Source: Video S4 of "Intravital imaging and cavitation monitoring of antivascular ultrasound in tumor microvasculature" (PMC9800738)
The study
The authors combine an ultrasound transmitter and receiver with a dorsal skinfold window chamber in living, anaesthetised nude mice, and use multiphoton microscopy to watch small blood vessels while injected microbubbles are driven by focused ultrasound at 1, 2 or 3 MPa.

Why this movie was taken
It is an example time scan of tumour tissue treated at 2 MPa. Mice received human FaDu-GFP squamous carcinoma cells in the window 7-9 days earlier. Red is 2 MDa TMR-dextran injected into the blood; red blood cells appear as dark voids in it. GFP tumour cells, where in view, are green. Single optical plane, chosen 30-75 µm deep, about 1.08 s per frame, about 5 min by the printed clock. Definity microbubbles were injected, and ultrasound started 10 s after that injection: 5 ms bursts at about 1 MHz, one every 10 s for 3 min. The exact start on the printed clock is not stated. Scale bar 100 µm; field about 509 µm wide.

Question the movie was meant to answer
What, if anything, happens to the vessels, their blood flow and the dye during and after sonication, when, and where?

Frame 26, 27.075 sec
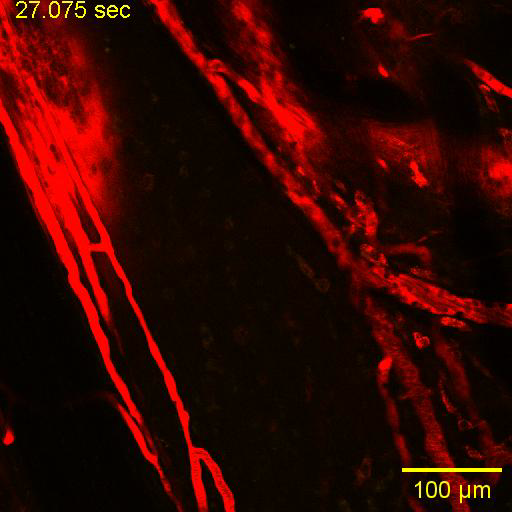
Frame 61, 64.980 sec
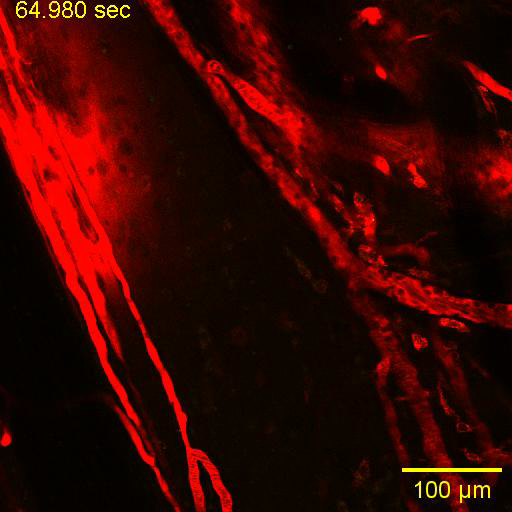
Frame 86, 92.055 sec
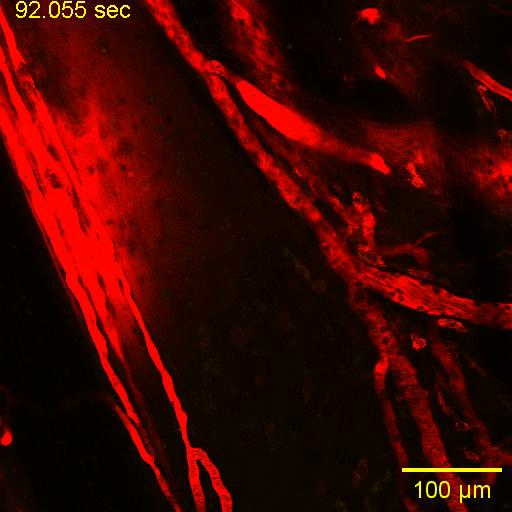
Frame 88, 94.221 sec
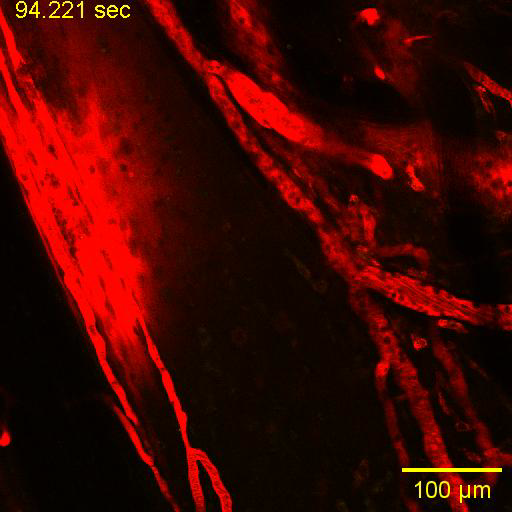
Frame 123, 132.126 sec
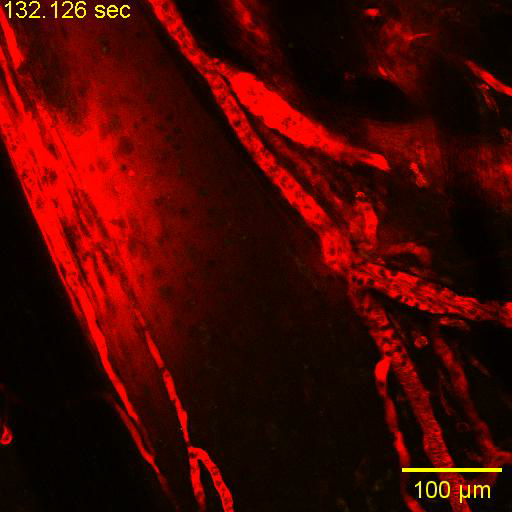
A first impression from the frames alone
The constricted branch starts reopening before the third capillary breach. Frames: the branch is narrow at 84 s but already wide and evenly bright at 92 s; the capillary bed surges only at 93-94 s. Thus one shared burst at 93 s cannot explain the start of reopening, although it may have completed it. The two earlier narrowings came with or shortly after breaches. Inference: the constriction may have its own recovery time, with smooth-muscle relaxation or pressure rebuilding, or an earlier burst that caused no visible leak may have triggered it. This separates vessel tone from leakage and weakens a simple one-burst, two-effects account.

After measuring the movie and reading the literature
Squeezed vessel starts reopening before next jolt
In one small vessel in a mouse tumour window, both times it was clamped narrow after an ultrasound-related jolt it began to reopen about 6-7 seconds before the next visible jolt and leak, and only the last step open came with a jolt; what reopens it was not tested.

The branch starts to reopen before the capillary bed surges, and it did so in 2 of 2 cycles in this one vessel. No burst log, muscle marker, pressure reading or z-data exist for this movie, so what reopens it is untested.

Near its neck the lumen is 26.8 µm at rest, 8.9 µm after the 14 s event, and 3.6±0.4 µm after the 64 s event. The second reopening leaves that floor at 86.6-87.7 s, reaches 15.4 µm at 92.1 s and steps to 24.4 µm at 93.1 s. A second in-plane section opens over the same frames, though it later dims and recovers while the neck stays open. The capillary dye jumps only in frames 87-89, and tissue motion is at background through frame 86. A neighbouring vessel keeps its width until then, against a focus shift. 'Evenly bright' is partly clipping. The first reopening began at 31.4 s, about 7 s before the next jolt.

Bursts are not printed on the clock. Strong jolts in Video 6 fit 9.98 s, the paper's 10 s setting. Carried over from this movie's first jolt, the rhythm lands near the second narrowing and the 93 s step, while the reopenings fall 8 s and about 3 s after a predicted burst. This is weak support: the clock is borrowed, the second match is 0.2 s by eye but 1.1 s by the automatic detector, the 38.5 s jolt is half a period off, and the main movie's own events do not show a 10 s rhythm. Most predicted bursts leave no clear jolt, so a quiet burst could precede the second reopening.

The best reading, about even odds, is constriction set off by jolting events and released later by relaxing muscle, perhaps with returning pressure. Passive refilling is the main rival: bright cell-poor dye appears distally while the neck is narrow, whereas the first cycle regained streaked flow. A fixed recovery time is not supported, with delays of about 17 and 23 s. The pattern repeats in 0 of 3 other movies; the one comparable constricted vessel, in Video 3, does not reopen quickly.

The authors already describe this vessel as undergoing 'constriction and then dilation', and a chick-membrane study describes the same sequence. What remains new is the double cycle and its order relative to visible jolts, in one vessel: a modest extension.

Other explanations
1. Passive pressure or flow redistribution reopens the branch (30%). For: in cycle two the distal and middle parts fill while the neck is narrow, with bright cell-poor dye instead of streaked flow; the distal section later dims and recovers while the neck stays open. Against: the first reopening regains streaked flow. Can act together with relaxation; not separated here.
2. A delayed effect of a burst with no visible leak (15%), for example the predicted 83.5 s burst. For: onset about 3 s later, and most predicted bursts leave no clear jolt, so silence is weak evidence. Against: the first reopening starts 8 s after its predicted burst, so a common delay does not fit.
3. z-shift returning the lumen to the plane (4%). Against: neighbouring vessel and tissue stable over frames 76-86, two separated sections open together. It may contribute to the 93 s step, when tissue moves 1-2 px.
4. The 93 s event starting the reopening (1%): contradicted by order, 0 of 2 onsets coincide with a visible jolt.
5. Clipping mimicking width: rejected; edges move and a lower threshold gives the same course at the neck.

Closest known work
Nearest: PMC10945333 (opened at passages). Chick membrane, 2 MPa: microbubble activation, flow reversal, 'vessel segment constriction, and then dilation and flow directionality recovery'; also constriction or dilation over minutes. Same sequence; other tissue, and the passages read do not time reopening against bursts or leaks.
- PMC9800738 (source, opened): same vessel, constriction then dilation, without timing.
- PMC10405856 (review, opened at passages): temporary flow loss recovering in 5-30 min, possible vasospasm; slower, no diameters.
- PMC10887035 (opened at passages): only cites the source's constriction.
Other hits read as abstract openings only.
What is left as new: in one vessel, two constrict-reopen cycles, each reopening starting before the next visible jolt.

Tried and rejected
- Line-by-line search for an ultrasound signature in the main movie: outlier rows at 14.15 s but many unrelated ones.
- A burst period from block shifts in the main movie: regions gave different peaks, 10 s not consistently favoured.
- Row-strip onsets in all movies: noisy; main best 13.4 s, R(9.96)=0.25; Video 1 R 0.31; Video 3 R 0.50; Video 6 R 0.64. Only strong Video 6 events kept.
- Frame-level jolts: Video 3 has 4 events, best 10.0 s, but 9% of random sets do as well; the main movie has only 3, R(9.97)=0.38.
- Mid and distal branch widths: merge with a neighbouring vessel.
- A check failed (library argument), replaced by a check.

